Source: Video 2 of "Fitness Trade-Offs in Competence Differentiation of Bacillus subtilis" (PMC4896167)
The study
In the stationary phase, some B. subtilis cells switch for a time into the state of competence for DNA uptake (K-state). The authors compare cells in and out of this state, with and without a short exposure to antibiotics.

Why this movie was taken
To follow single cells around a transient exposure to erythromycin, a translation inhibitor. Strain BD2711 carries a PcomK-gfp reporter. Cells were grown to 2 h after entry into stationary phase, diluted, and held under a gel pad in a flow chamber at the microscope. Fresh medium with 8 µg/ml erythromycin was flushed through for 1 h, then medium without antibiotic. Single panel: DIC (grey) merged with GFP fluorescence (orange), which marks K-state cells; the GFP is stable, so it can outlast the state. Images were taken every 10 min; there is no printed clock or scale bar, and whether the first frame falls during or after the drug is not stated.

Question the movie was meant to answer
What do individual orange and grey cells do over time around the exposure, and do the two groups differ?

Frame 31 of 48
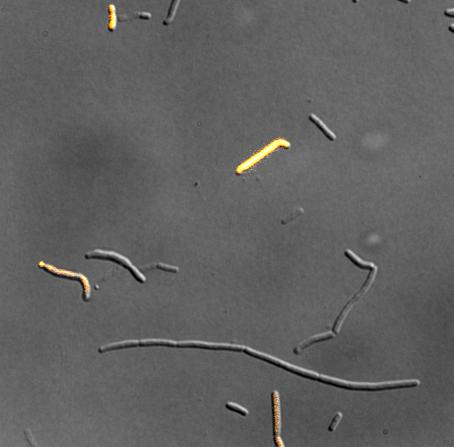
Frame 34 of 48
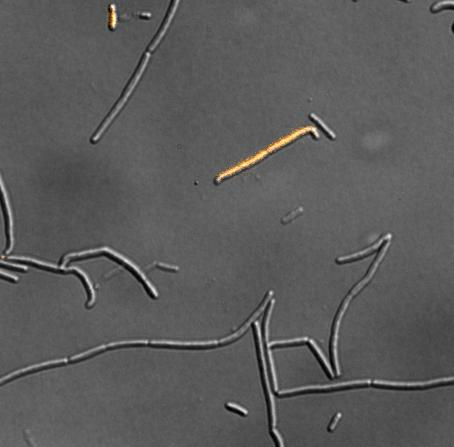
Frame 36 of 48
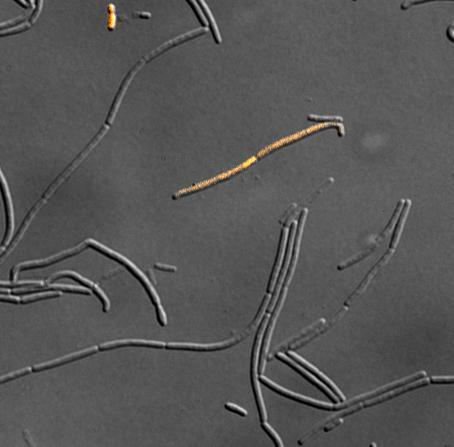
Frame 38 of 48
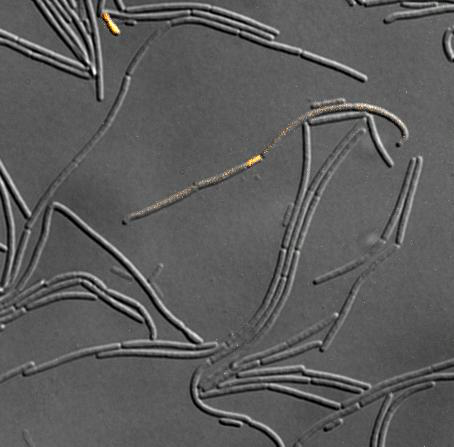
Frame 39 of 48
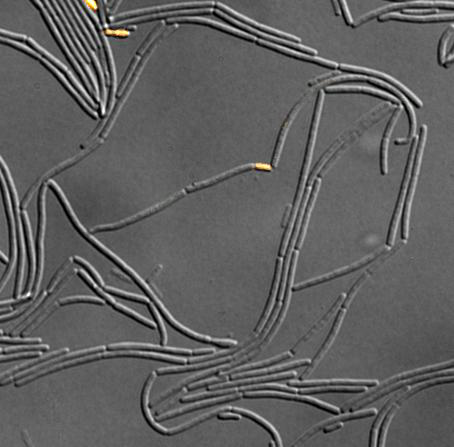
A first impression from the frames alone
The arrested GFP-bright compartment could be a DNA-free or chromosome-damaged segment, not a cell held in the K-state. Seen: signal is nearly uniform along the filament until about frame 34. From frames 35-36 one short segment near mid-filament stays bright with sharp borders, barely grows, and remains so after it breaks free. Inference: two septa may have closed close together around a region without an intact chromosome. Such a compartment would inherit stable GFP and could not sustain growth, giving the same picture as persistent ComK. Late septation in a filament leaving a replication or division block makes mis-segregation plausible. The notes list ComK, damage and dormancy, but not chromosome loss. If true, a GFP-bright non-growing cell after K-state exit is a division error, not a persister.

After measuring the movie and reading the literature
One bright segment stops growing as siblings grow
As one bacterium recovered from an antibiotic and grew into a long filament, a short piece near its middle became walled off and stayed intact and fluorescent without growing while its sisters grew on for about another hour; this is a single case, and the movie cannot show whether that piece lacked DNA.

The test that would decide this finding cannot be run: there is no DNA marker and no short-lived ComK reporter, only DIC and stable GFP. The compartment is real; its cause is untested; and it is one case, in 1 of 4 regrowing K-state lineages here and 0 of 2 other movies.

K-state cells of B. subtilis stop growing and dividing, then recover. This one elongates as a bright rod from 57 px (frame 31) to 199 px (frame 37), doubling in about 33 min, nearly evenly fluorescent until frame 34. A septum-like dip appears at its midpoint. From frame 35 a segment beside the dip stays bright while both flanks fade: 98 against a median of 36 in frame 37. It remains a short rod of 2.4-3 um to the end and is separate by frame 40.

How long does that contrast with the neighbours? Less than I first claimed. Covered area grows 3.5-fold in frames 35-41 but only 1.2-fold in frames 41-48. The arrest is clear for about an hour; later, everything slows.

The brightness needs no special biology. A rough fit on three frames matches it to the parent at about 130 px, reached between frames 34 and 35. The fit fails at frame 34, which is dim across the field, so it is descriptive. The signal then stays flat relative to a never-growing orange pair. Stable GFP that is no longer diluted explains this. It argues only weakly against persistent ComK, because that pair is itself a K-state cell and the overlay is clipped. Sudden leakage is excluded: another orange cell shows it, 113 to zero in one interval.

Faulty chromosome inheritance is the leading cause, about 35%; strictly DNA-free, about 20%. Short septum spacing beside the first division, unlike the lower recovering filament (by eye), favours it, as does the reported effect of forced ComK on replication and nucleoid spacing. Against it, the compartment is long enough to hold a nucleoid and most lineages show nothing similar. A polar knob in another lineage pre-dates its filament and is not counted. No drug-free movie exists, so erythromycin cannot be blamed.

The paper does not report it. Figure 5A shows this field but crops the lineage out and ends at about frame 34; Figures 1, 4 and 6 and Figs S3, S6, S7 do not show it. The nearest published result is persister partitioning in Gram-negative bacteria. What is left as new is a single B. subtilis example, and a caution: with stable GFP, a bright non-growing cell after K-state exit need not still be in the K-state.

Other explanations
1. Persisting or re-entered K-state, about 20%. For: K-state arrests growth; the parent stayed bright while doubling in frames 20-31, consistent with continued reporter synthesis. Against: no rise in signal over 100 min. This is weak: the reference pair is itself a K-state cell that never grew, so a flat ratio cannot separate passive retention from synthesis balanced by bleaching, and clipping could hide a small rise.
2. Non-DNA damage partitioned into one compartment, about 20%. For: uneven partition is known in Gram-negative persisters (PMC10090945). Against: no wall defect or aggregate visible in DIC.
3. Abortive asymmetric (sporulation-like) or other misplaced division, about 10%. For: a polar knob in the left lineage (frames 22-33) and a lobed arrested pair. Against: this segment is mid-filament and formed during fast growth.
4. Death with intact membrane for another reason, ordinary dormancy, or slow growth then overtaken by the field-wide slowdown after frame 41, about 15%.
5. Display artefact, under 3%: thresholding exaggerates contrast, but a separate short rod is seen in DIC from frame 40.
6. A different cell lying on the filament, under 3%: the segment is collinear and emerges from a near-uniform filament.

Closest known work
Nearest: PMC10090945 (opened by search terms; Fang & Allison 2023). Resuscitating ampicillin and quinolone persisters of E. coli and other Gram-negatives divide unevenly into growing and non-growing daughters, after filamentation for quinolones. Same: a recovering filament yields growing progeny plus a non-growing daughter. Left as new: one example in B. subtilis, after erythromycin, from a K-state cell, mid-filament rather than at a parental pole, labelled by retained reporter.
PMC12403567 (opened by search terms): forced ComK blocks replication and division, widens nucleoid gaps and kills. Makes segregation faults plausible; no recovery, no arrested compartment.
PMC4474612 (opened by search terms): ComGA/MreB restrain elongation during escape; cites Hahn 1995 on mecA and nucleoid partitioning (original not opened). Whole cells, no compartment.
PMC7317962 (opened by search terms): Noc, MinD, Spo0J protein higher in competent cells; context only.
PMC4896167: source, see above.

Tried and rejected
Withdrawn from my first version: the claim of arrest for over two hours against free growth (twelvefold expected). The field slows after frame 41, so only about an hour is a clear contrast. Also withdrawn: the frame 34 brightness-equivalent length, because that frame is dim overall.
Artefact: rejected (in-focus frames only; separate rod in DIC). Minicell: rejected by size. GFP rise as a sign of active ComK: not found, but the test is weak. Sudden leakage: rejected against the cell that lost all GFP in one interval.
Polar knob in the left lineage as a second case: knob already visible in frames 22-26 before the filament diluted, and it reaches the field edge in frame 34 (knob 109.5 vs body 9.0 in frame 33); not counted. Video3: brief unequal dilution between parts of two filaments (frames 51-58), but all parts go grey and grow; counts against generality. Video1: a bright wider end (frames 12-17) is crowded, may be a separate cell and fades.
Not runnable: DNA content, ComK activity, membrane stain, drug-free control, second erythromycin field.

